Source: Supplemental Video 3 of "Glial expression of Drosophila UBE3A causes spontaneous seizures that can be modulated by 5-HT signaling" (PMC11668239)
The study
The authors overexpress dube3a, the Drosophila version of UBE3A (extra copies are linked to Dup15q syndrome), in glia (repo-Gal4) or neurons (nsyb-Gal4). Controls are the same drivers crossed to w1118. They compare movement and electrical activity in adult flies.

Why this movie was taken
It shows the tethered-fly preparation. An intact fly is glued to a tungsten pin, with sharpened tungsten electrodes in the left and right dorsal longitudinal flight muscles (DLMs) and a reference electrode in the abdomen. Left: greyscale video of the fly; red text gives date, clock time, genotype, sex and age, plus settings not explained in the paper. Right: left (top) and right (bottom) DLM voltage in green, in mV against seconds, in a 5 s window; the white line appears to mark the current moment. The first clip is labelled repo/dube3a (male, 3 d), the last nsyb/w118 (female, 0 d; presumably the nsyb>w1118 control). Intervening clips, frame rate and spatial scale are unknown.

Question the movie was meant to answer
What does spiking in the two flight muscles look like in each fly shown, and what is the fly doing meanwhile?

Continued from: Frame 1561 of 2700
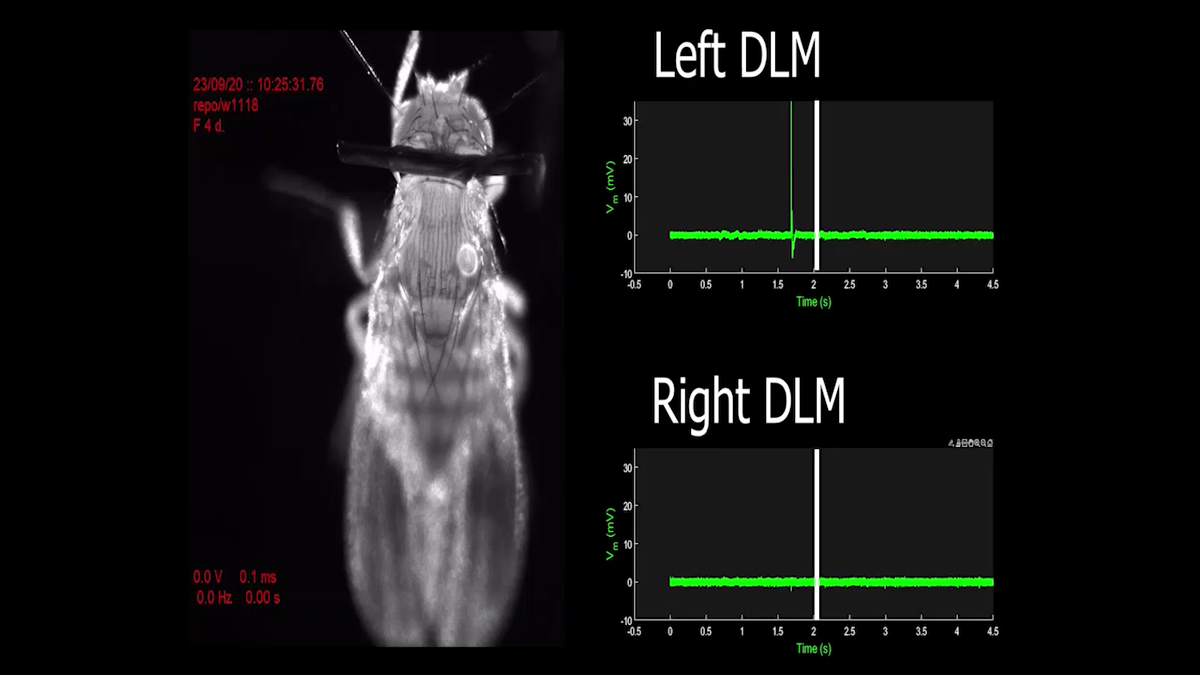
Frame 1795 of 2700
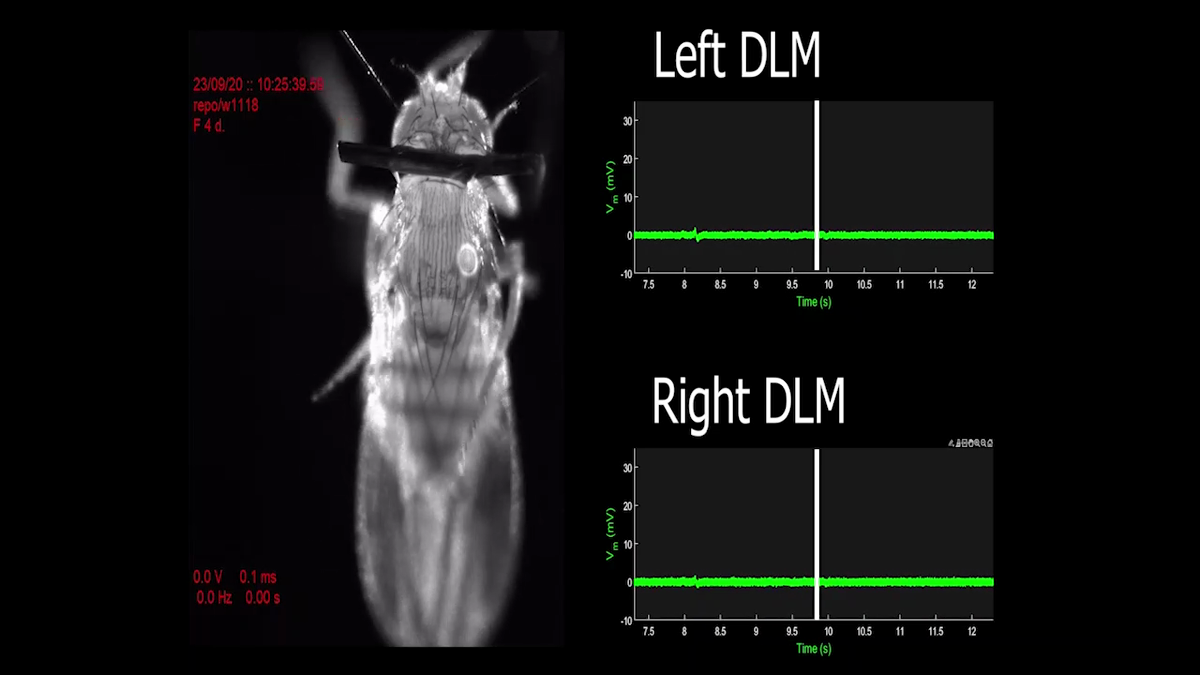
The control's flight motor neurons stay silent while its leg circuits keep working. After the lone left spike at 1.7 s, neither DLM fires again through 12.3 s, more than 10 s, yet the legs change posture in every sampled view and the wings stay folded. Legs reach back beside the wings at around 4.7–5.9 s, and at 9.8 s a right hind leg appears to rest against its wing, all without a spike. None of these contacts bends a wing as far as the push at 1.7 s did. Leg–wing contact alone is therefore not enough to fire a DLM, but a response to strong wing displacement remains possible.

At about 8.0 s both hind legs lie along the wings and press them in slightly; they swing clear by 8.2 s. At about 8.15 s both channels show a simultaneous deflection of only 1–2 mV. This is probably distant leg-muscle activity or movement at the shared abdominal reference, rather than a spike in either recorded fibre.

The glial dube3a fly fired seconds-long bilateral trains; this control shows none so far. Its right muscle has produced no full spike, however, so that electrode's sensitivity remains unproven.

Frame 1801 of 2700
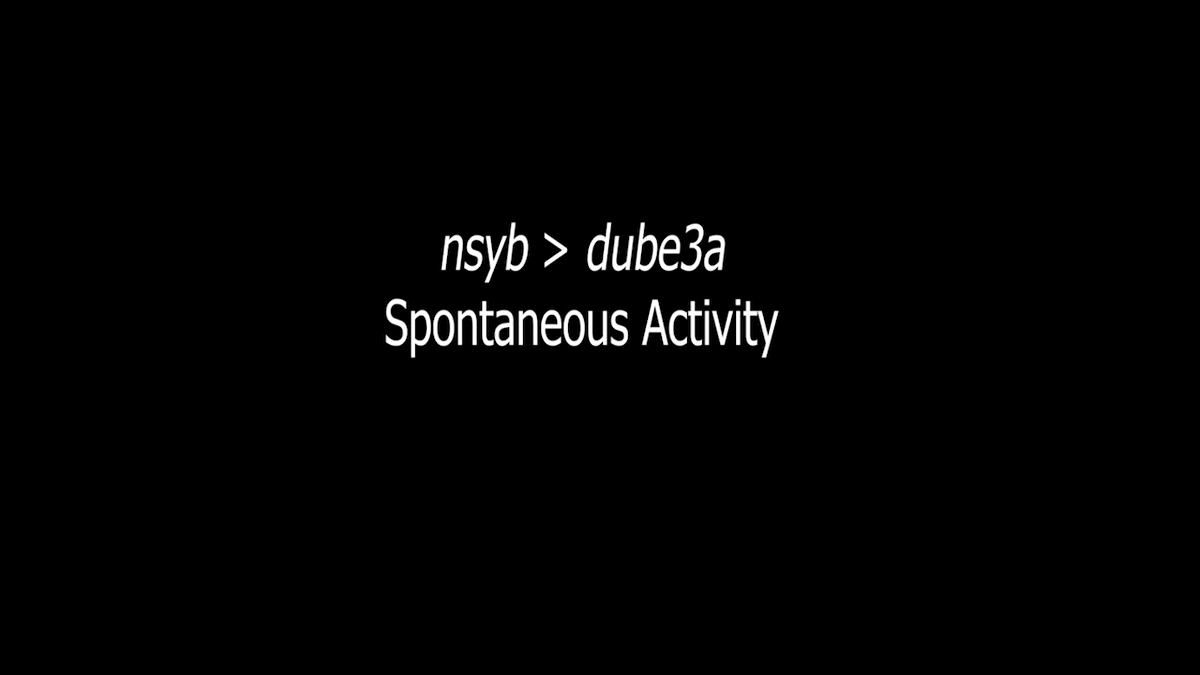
No new muscle activity is shown: the glial control recording has ended, and a title introduces spontaneous activity in nsyb>dube3a. This fly should overexpress Dube3a, a ubiquitin ligase, in neurons rather than glia, probably including the DLM motor neurons and the circuits driving them. Earlier bang-sensitivity work found seizures with glial but not neuronal overexpression, and linked the glial effect to loss of the sodium–potassium pump subunit ATPα, which would impair potassium clearance. If the first fly's bursts arose that way, this fly should lack long bilateral trains; similar trains would instead show that excess Dube3a within neurons can be enough, or that the preparation itself provokes them.

The control leaves one left spike and no train through 12.3 s. That contrast is weaker than it looks, because the glial dube3a fly also stayed silent for at least 12 s after its third burst, so the control clip could simply have missed a rare discharge.

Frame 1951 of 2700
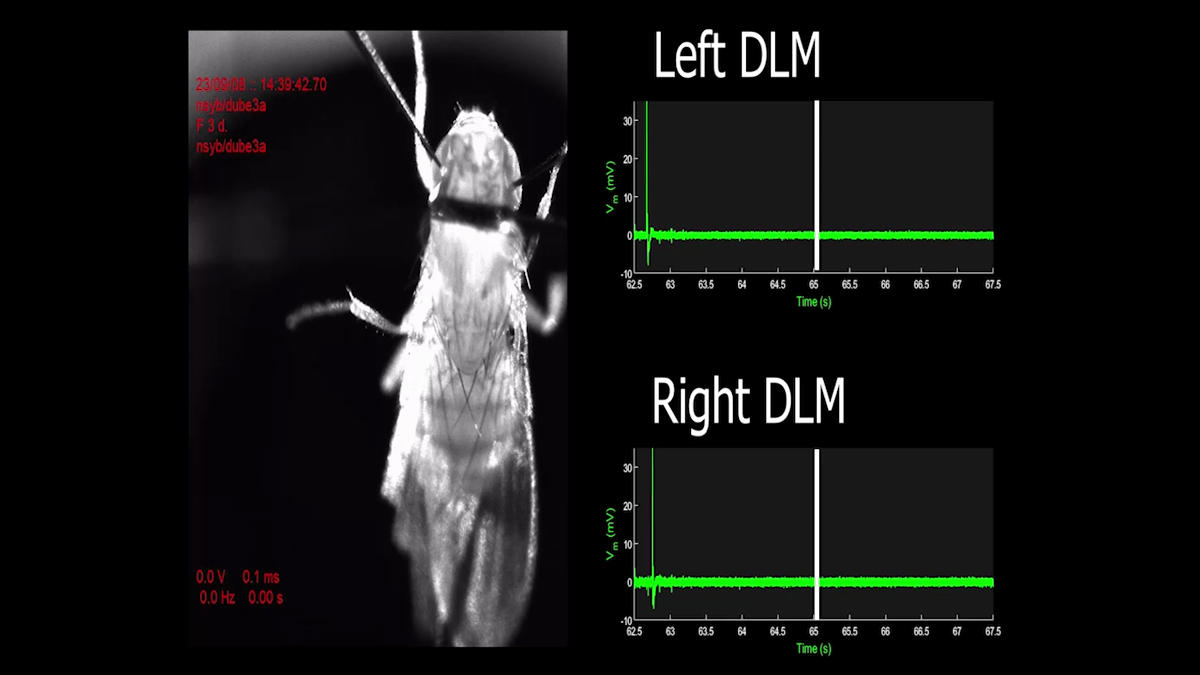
The neuronal dube3a fly's flight motor neurons fire one spike per side and then fall silent. In this 3-day female the left DLM spikes at about 62.7 s and the right roughly 80 ms later. Each spike exceeds 35 mV, undershoots to about −7 or −8 mV, and is followed by a flat baseline to 67.5 s. The giant-fibre escape pathway normally drives the two sides within a millisecond or so, so this lag argues against it. A brief shared excitation probably brought both motor neurons to threshold separately. Millivolt-sized deflections in both channels over the next 0.3 s may come from other muscles or body movement.

No train follows, unlike in the glial dube3a fly, and the control's lone spike was one-sided; a single pair is too little to call abnormal. The wings are folded and a leg is held out sideways, but this posture comes 2.3 s after the spikes, so it cannot show whether they accompanied grooming. Stimulus settings read zero, consistent with spontaneous firing. The axis begins at 62.5 s, so any earlier activity is unseen.

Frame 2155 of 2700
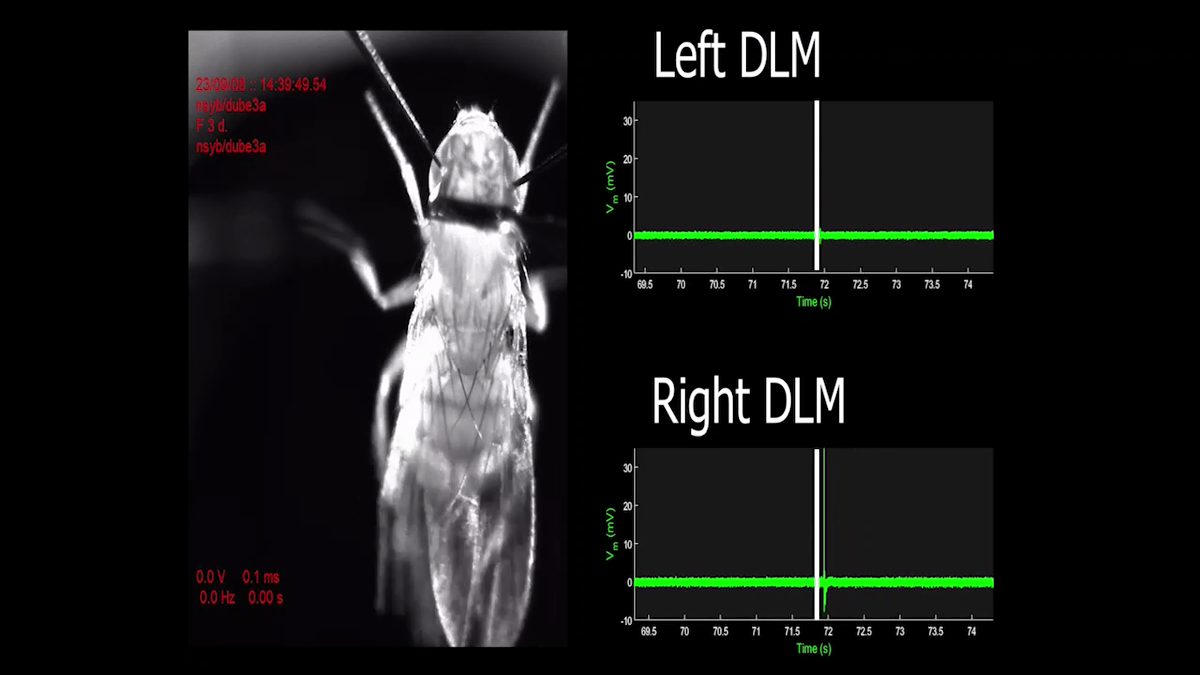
The neuronal dube3a fly keeps its flight motor neurons silent for about 9 s, then fires a single right-DLM spike at about 71.95 s, about 0.1 s ahead of the current moment. It exceeds 35 mV and undershoots below −6 mV, while the left shows at most a deflection of 1–2 mV, probably electrical spread. No train follows through 74.3 s. One side can therefore fire without the other, so the earlier pair need not reflect tight coupling.

After the left middle leg swings forward at about 65–66 s, the legs hold nearly steady until about 68.8 s. By 69.2 s the left hind leg has swung out, and both middle legs then move. The wings hold almost the same posture until about 71.3 s. From about 71.5 s they bunch and shift, still folded, and just before the spike the left hind leg reaches back beside them, probably during wing grooming. As in the control, an isolated spike thus coincides with displacement of the wings near a hind leg, whereas almost 3 s of leg movement before it evoked none. So far this resembles the control's sparse output more than the glial dube3a fly's bilateral trains.

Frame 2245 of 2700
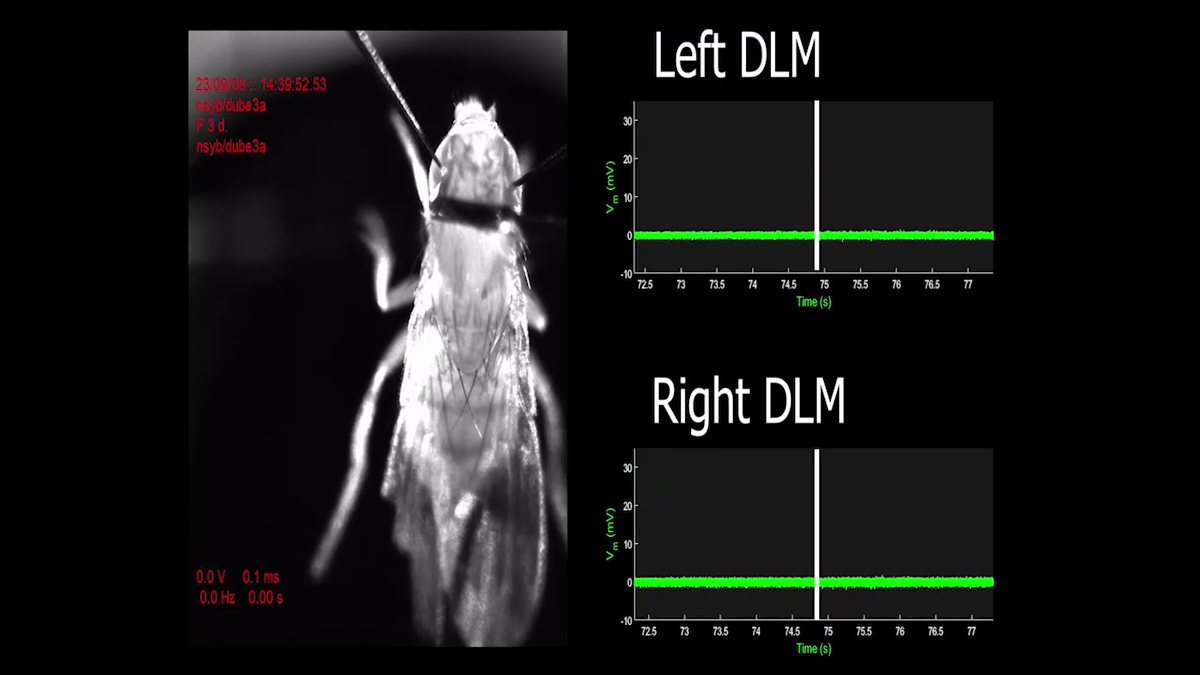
The neuronal dube3a fly's right flight motor neuron fires its single spike at about 71.95 s, and neither DLM spikes again through 77.3 s, so the spike did not start a train. Around the spike, the left hind leg moves from beside the wings to an outstretched position, and the folded wings settle into a broader arrangement that persists. As in the control, the spike thus falls near a leg-associated change in wing posture. The spiking muscle is opposite the visible grooming leg, however, so a simple same-side reflex does not explain it well.

At about 73.9 s the same leg returns to the wing's edge and swings out again within half a second, probably another grooming stroke. The wings barely move, and both DLMs stay silent. Leg proximity is therefore not enough; the spike may need wing displacement or a chance rise in central excitation. The forelegs also shift, so motor activity continues without flight-circuit recruitment, unlike the glial dube3a fly's long trains.

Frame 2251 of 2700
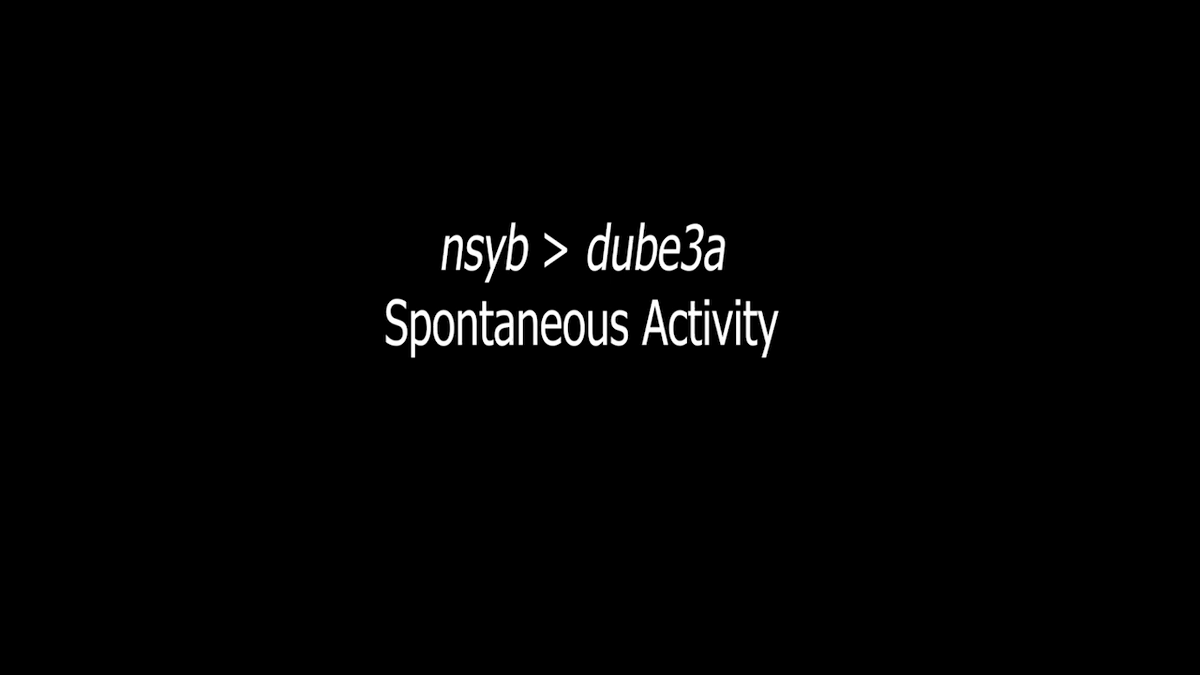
No new muscle activity is shown: the neuronal dube3a recording has ended, and its flight motor neurons leave one staggered left–right pair and one lone right spike in about 15 s (62.5–77.3 s), with no train. Excess Dube3a in neurons therefore did not produce the first fly's recurrent bilateral discharges here, which fits the earlier bang-sensitivity work, although so short a sample could miss rare bursts.

The title again reads nsyb>dube3a, but the last clip is labelled nsyb/w118. Unless another overexpressing fly comes first, this title is probably a mistake, and the genotype printed on the recording should decide. A driver control without the transgene would test whether sparse spikes are simply normal output. Similar isolated spikes would support that; long trains would implicate the driver background or preparation. If that fly is the 0-day female, immaturity after emergence could also alter its motor activity.

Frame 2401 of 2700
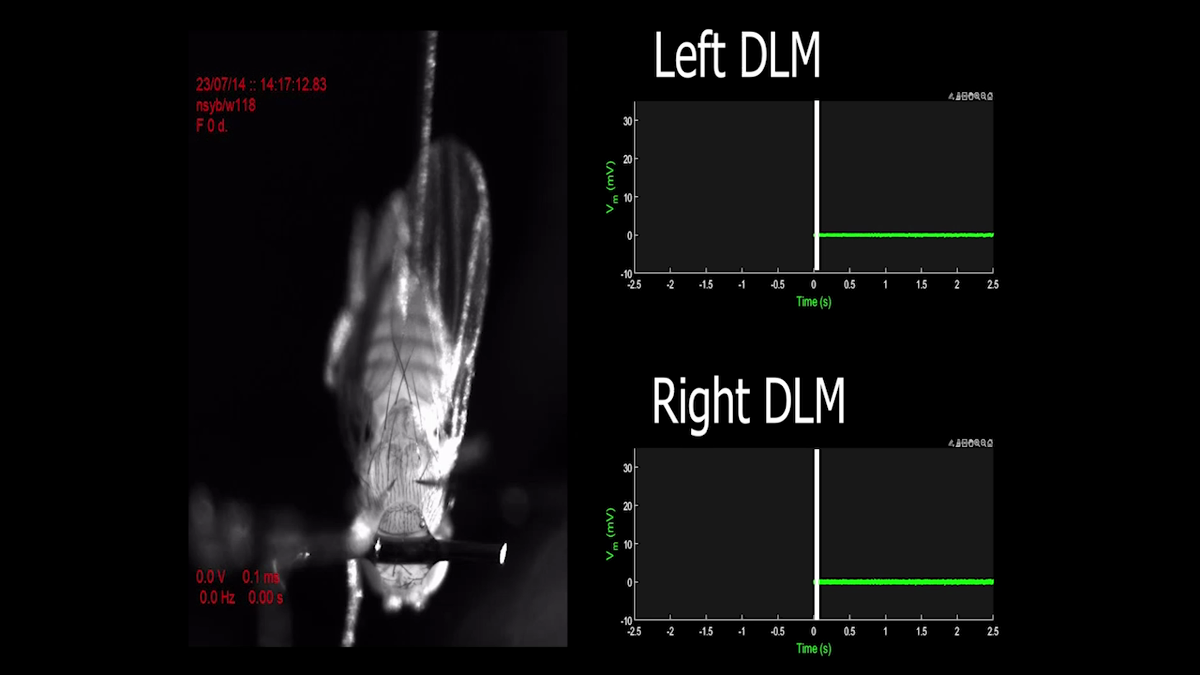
The neuronal driver control begins with its flight motor neurons silent: neither DLM spikes in the 2.5 s of trace displayed, and both baselines lack even the millivolt deflections seen around movement in earlier flies. The printed genotype, nsyb/w118, supports my suspicion that the preceding nsyb>dube3a title was wrong. This fly should carry the neuronal Gal4 driver without the dube3a transgene, so its output tests whether sparse single spikes are normal.

The fly is probably already grooming: a right hind leg lies along the right wing, which is tilted and pressed in over the abdomen, while the left wing lies flat and looks broad and fully expanded. The right wing is thus strongly displaced without a right-DLM spike, so wing bending by a leg does not always fire the muscle on that side. Expanded wings and clear abdominal bands suggest the fly is past the first stage after emergence, although "0 d" could also be an unfilled entry. No spike has yet shown that either electrode is recording well, so this brief silence says little about excitability.

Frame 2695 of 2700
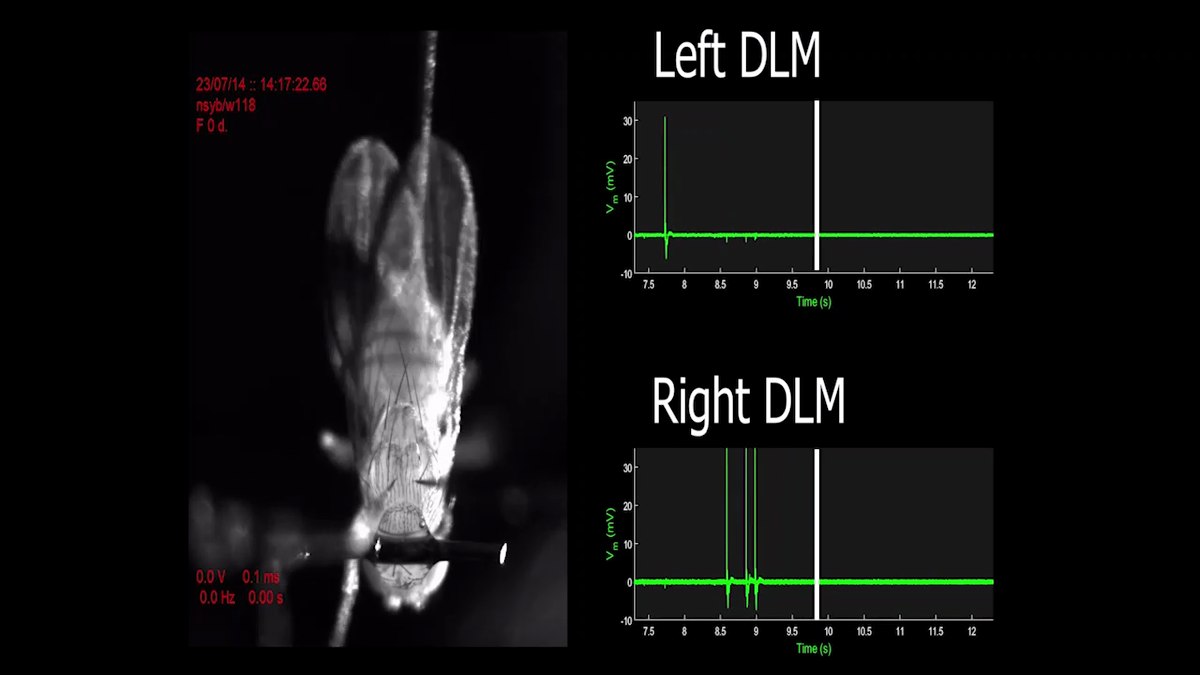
The neuronal driver control grooms almost continuously, and its few DLM spikes fall within that grooming, each on the side being worked. Its legs move throughout the clip, with the hind legs repeatedly drawn along both wings. The left DLM fires once at about 7.7 s, just as a left hind leg pushes the left wing into a narrow fold. The right DLM fires three times at about 8.6, 8.9 and 9.0 s. Over this period a right leg bends over the right side of the thorax, the right wing is held further out than usual, and a right leg then returns along it.

The match is not one-to-one. Hind legs fold the right wing at 0, 3.3 and 7.5 s, and both wings at 9.5 s, without a spike on the displaced side. Wing bending may raise the chance of a spike, or grooming circuits may occasionally carry the motor neuron along with the legs. Both muscles stay silent from 9.0 through 12.3 s. Spikes on both sides show that both electrodes work.

The short right-side cluster approaches 8 Hz but has no left counterpart, so excitation probably reached motor neurons separately. Four spikes here against three in the neuronal dube3a fly suggest sparse firing is ordinary. Only the glial dube3a fly showed seconds-long bilateral trains, though the single fly per genotype leaves their cause open.

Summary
Motor neurons in the thorax drive the DLMs, and each motor-neuron spike evokes one large muscle spike (PMC10232364), so the traces report central output to each side. In the glial dube3a male, in a clip the authors title "spontaneous seizure", both sides discharged together three times, from about 1.5 to 5.1 s, 14.4 to 17.9 s and 27.0 to 30.2 s. The right side led each time. Firing rose to roughly 10–15 Hz and then slowed to silence, as if shared drive built up and faded; the third burst was weaker on the left. Nothing followed through 42.3 s. The first burst began with a leg kick on both sides. In the second and third, a nearly motionless fly shifted its folded wings slightly, held them there through the train and let them drift back.

The other flies fired sparsely. The glial control fired one left spike at 1.7 s in about 12 s. The neuronal dube3a fly fired a staggered left–right pair near 62.7 s and one right spike at 71.95 s in about 15 s. The neuronal control fired one left spike at 7.7 s and three right spikes at 8.6–9.0 s in about 12 s. These three flies moved their legs far more than the first and apparently groomed their wings, mostly without spiking.

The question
The movie answers this largely. Only the glial dube3a fly showed seconds-long bilateral trains (frames 151–1105), with its wings folded and not beating, so it was not flying; its legs moved until about 3 s and then stayed almost still, and it later fell silent (frame 1345). The glial control's lone spike came as a hind leg pushed the wing on that side (frame 1561). The neuronal dube3a fly's right spike came as its wings shifted beside a hind leg (frames 2155–2245); the video does not cover its earlier pair. The neuronal control's spikes came during grooming of the same side (frame 2695). The cause of the trains is not settled: there is one fly per genotype, in short excerpts differing in sex and age. The first clip alone prints 80 V and 2 Hz, but its quiet baselines show no pulses at that rate, so stimulation during the excerpt is unlikely.

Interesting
First, the glial dube3a bursts began about 13 s apart, then a fourth failed to appear. A slowly recovering circuit, perhaps limited by sodium–potassium pump activity or potassium clearance, could explain this, as could irregular onsets. My confidence is low. Recordings of many unstimulated flies for several minutes, with glial ATPα restored, would test it.

Second, each of the later bursts held the folded wings displaced by about 1–2% of body width, and the wings relaxed over 1.5–2 s as spiking ended. That the shift is tied to the bursts is clear; that it is sustained DLM tension is only moderately likely, because in the third burst most of it came before the train. Spike height also fell during fast firing (left, from about 31 to 26 mV) and recovered only partly as firing slowed. Driving the motor neurons at matched rates in control flies, while imaging muscle calcium and wing position, would test both.

Third, isolated spikes in all three sparsely firing flies fell near wing displacement by grooming legs. In both controls the leg and spike were on the same side, although several equally strong wing folds in the neuronal control evoked none. Wing mechanosensors may bring the motor neurons close to threshold, grooming circuits may spill over into them, or the timing may be chance. My confidence is low to moderate. Deflecting a wing with a probe, with and without silencing its sensory neurons, would separate these.

